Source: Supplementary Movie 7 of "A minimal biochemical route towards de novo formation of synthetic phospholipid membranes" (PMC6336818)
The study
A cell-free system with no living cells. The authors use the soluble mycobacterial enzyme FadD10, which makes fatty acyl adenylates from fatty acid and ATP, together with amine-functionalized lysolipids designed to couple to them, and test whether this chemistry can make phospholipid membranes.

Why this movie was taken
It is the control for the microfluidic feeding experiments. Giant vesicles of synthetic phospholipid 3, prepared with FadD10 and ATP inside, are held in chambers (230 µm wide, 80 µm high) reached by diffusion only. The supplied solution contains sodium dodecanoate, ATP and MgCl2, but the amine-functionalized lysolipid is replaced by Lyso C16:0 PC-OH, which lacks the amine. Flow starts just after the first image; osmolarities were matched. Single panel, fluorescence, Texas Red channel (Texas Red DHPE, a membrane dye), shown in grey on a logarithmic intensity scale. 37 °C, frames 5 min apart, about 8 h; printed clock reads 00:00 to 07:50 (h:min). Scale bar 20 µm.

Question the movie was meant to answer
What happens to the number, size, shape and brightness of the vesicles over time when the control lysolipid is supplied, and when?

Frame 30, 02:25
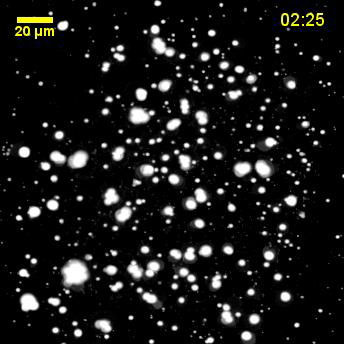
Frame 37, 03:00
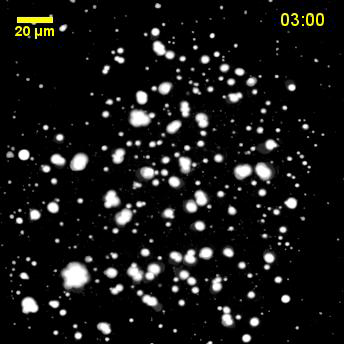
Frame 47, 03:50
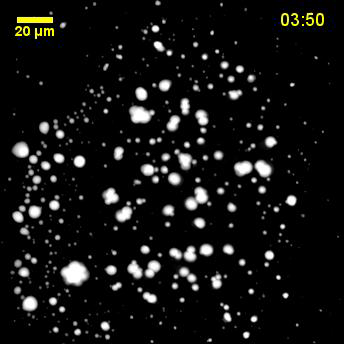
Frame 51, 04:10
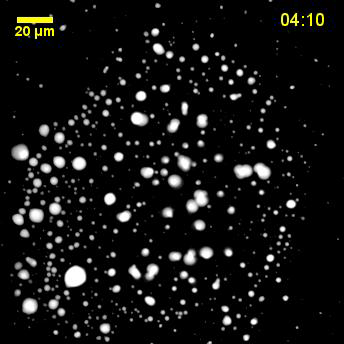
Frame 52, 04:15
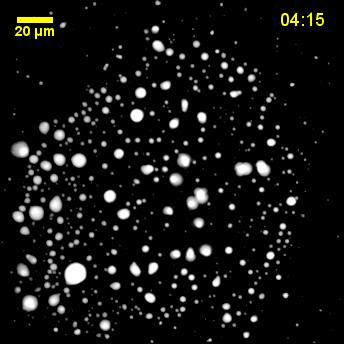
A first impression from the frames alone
The inward front is far slower than free diffusion across the chamber, so the membranes themselves probably hold it back. Seen: outer vesicles shrink from about 01:45, interior clusters collapse only around 04:05-04:25, and the last interior bodies vanish near 05:50. Known: a small amphiphile with a diffusion coefficient of a few hundred µm²/s crosses about 100 µm in well under a few minutes, and even small micelles need only minutes. Slow supply through the access channel could delay everything, but the chamber would then mix internally and respond nearly uniformly. Inference: an hours-long spatial order needs a sink inside, most simply lipid absorbing the amphiphile so that each zone must saturate before the next is exposed (a titration front). Simple diffusion, as the notes imply, is not enough. The sweep also seems to quicken between 03:50 and 04:25, unlike an ordinary diffusive front.

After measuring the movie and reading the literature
Vesicles dissolve edge first, over hours
In one movie, artificial membrane vesicles near the edge of a chamber fade about an hour before those at its centre, although dissolved feed should spread in about ten minutes; absorption of the feed by the vesicles could explain this but was not tested.

What cannot be tested comes first. There is one control movie, no tracer, no labelled feed, no varied vesicle load and no visible inlet. The cause of the delay is therefore inferred.

What is seen is edge-first loss. Of 249 vesicles or clusters followed, 51 of 85 outer ones (85 µm or more from the population centre) had lost half their signal at 3:00, against 5 of 164 inner ones. At 3:30 the counts are 77 of 85 outer, 22 of 113 intermediate and 1 of 51 central. Raw and focus-corrected counts agree. All four size classes show the trend, although small inner vesicles also fade more than large ones (56 of 111 against 9 of 53 by 3:55). Later, small new bodies appear, at the left before the right (18 of 68 against 0 of 15 before 3:50), with none in two control windows. Clusters round up around 4:00-4:25 (29 of 47), but without significant order by radius (p = 0.075). So an ordered interior collapse and a quickening front are not shown. The last pools vanish by about 5:50. Faint haloes appear across the whole field within 35 min; a focus change contributes.

The authors expect equilibration within 10 min, and my model of an empty chamber half-fills in 7 min. The recipe implies about 2 mM lipid against 40 µM of each amphiphile, so one equivalent needs about 50 chamber volumes through the neck. With that sink the model takes 2.4-7 h. Neck and sink together thus explain the delay in size; the membranes need not act alone.

Three results count against this. The model predicts order away from the inlet, while fading starts on all sides at similar times (178-195 min). Vesicles with more neighbouring lipid last longer at 3:00 (partial r 0.35), but this falls to 0.15 by 3:40 and is absent within the outer and inner groups. And lipid leaving outward from the margins would give edge-first loss too.

The paper reports late solubilization by surfactant and no significant size change for 5 h. Fig. 3 and Supplementary Figs 5 and 14 do not plot the control over time. Saturation of bilayers before dissolution is known, as is sequestration of a peptide by neighbouring bacteria. What remains is a spatial case in one chamber. A tracer, a labelled lysolipid and varied density would decide it.

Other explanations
(1) Slow or delayed delivery, including uptake by PDMS walls or Mg-dodecanoate precipitation (about 15%). For: no tracer; 9 mM Mg. Against: vesicles change within about 45 min of flow in movies 3-7, though ATP, Mg, osmotic or focus effects could do this; gives no spatial order by itself. (2) Lipid leaving the population outwards, margins emptied first and centre protected by neighbours (about 20%). For: edge-first on all sides, which my inlet model predicts poorly. Against: left-first new bodies suggest an incoming agent. Not tested. (3) Size differences: not sufficient, since all four size classes show the radial trend, but size does matter, especially inside (partial r 0.40 at fixed radius). (4) Focus tilt, vignetting, bleaching (about 10% as main cause): focus jumps are real; but raw and centre-normalised counts agree and new bodies appear in order. (5) Slow conversion at uniform concentration: does not give order with position.

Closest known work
Nearest: PMC10035035 (opened, passages): bilayers take up detergent until saturated, then dissolve; same saturation principle, in bulk, no spatial order. PMC6298785 (opened, passages): E. coli absorb antimicrobial peptide and spare other cells; same sequestration logic, but cells in wells and no inward front. PMC6733941 (opened, passages): vesicle swelling (about 5 s) then lysis (about 40 s) in Triton X-100; no collective delay. PMC6336818 (opened, source): same movie, no spatial order reported. PMC6381169 (abstract only): vesicle-to-sponge droplets on heating. Left as new: hours-long edge-first order in one vesicle chamber. Searches for a lysis wave in vesicle chambers found none, weak evidence.

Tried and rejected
Size as sufficient cause. Spurious detection of new bodies (0 in two control windows). Free diffusion in an empty chamber (7 min). One-sided front for fading (sectors 178-195 min). Rounding time as a radial clock (p = 0.075). Quickening from one event: not obtainable. Neighbour-lipid test: 0.35 at 03:00 but 0.15 at 03:40 and absent within groups, so not used as proof. Other movies as repeats: wrong chemistry, small fields.

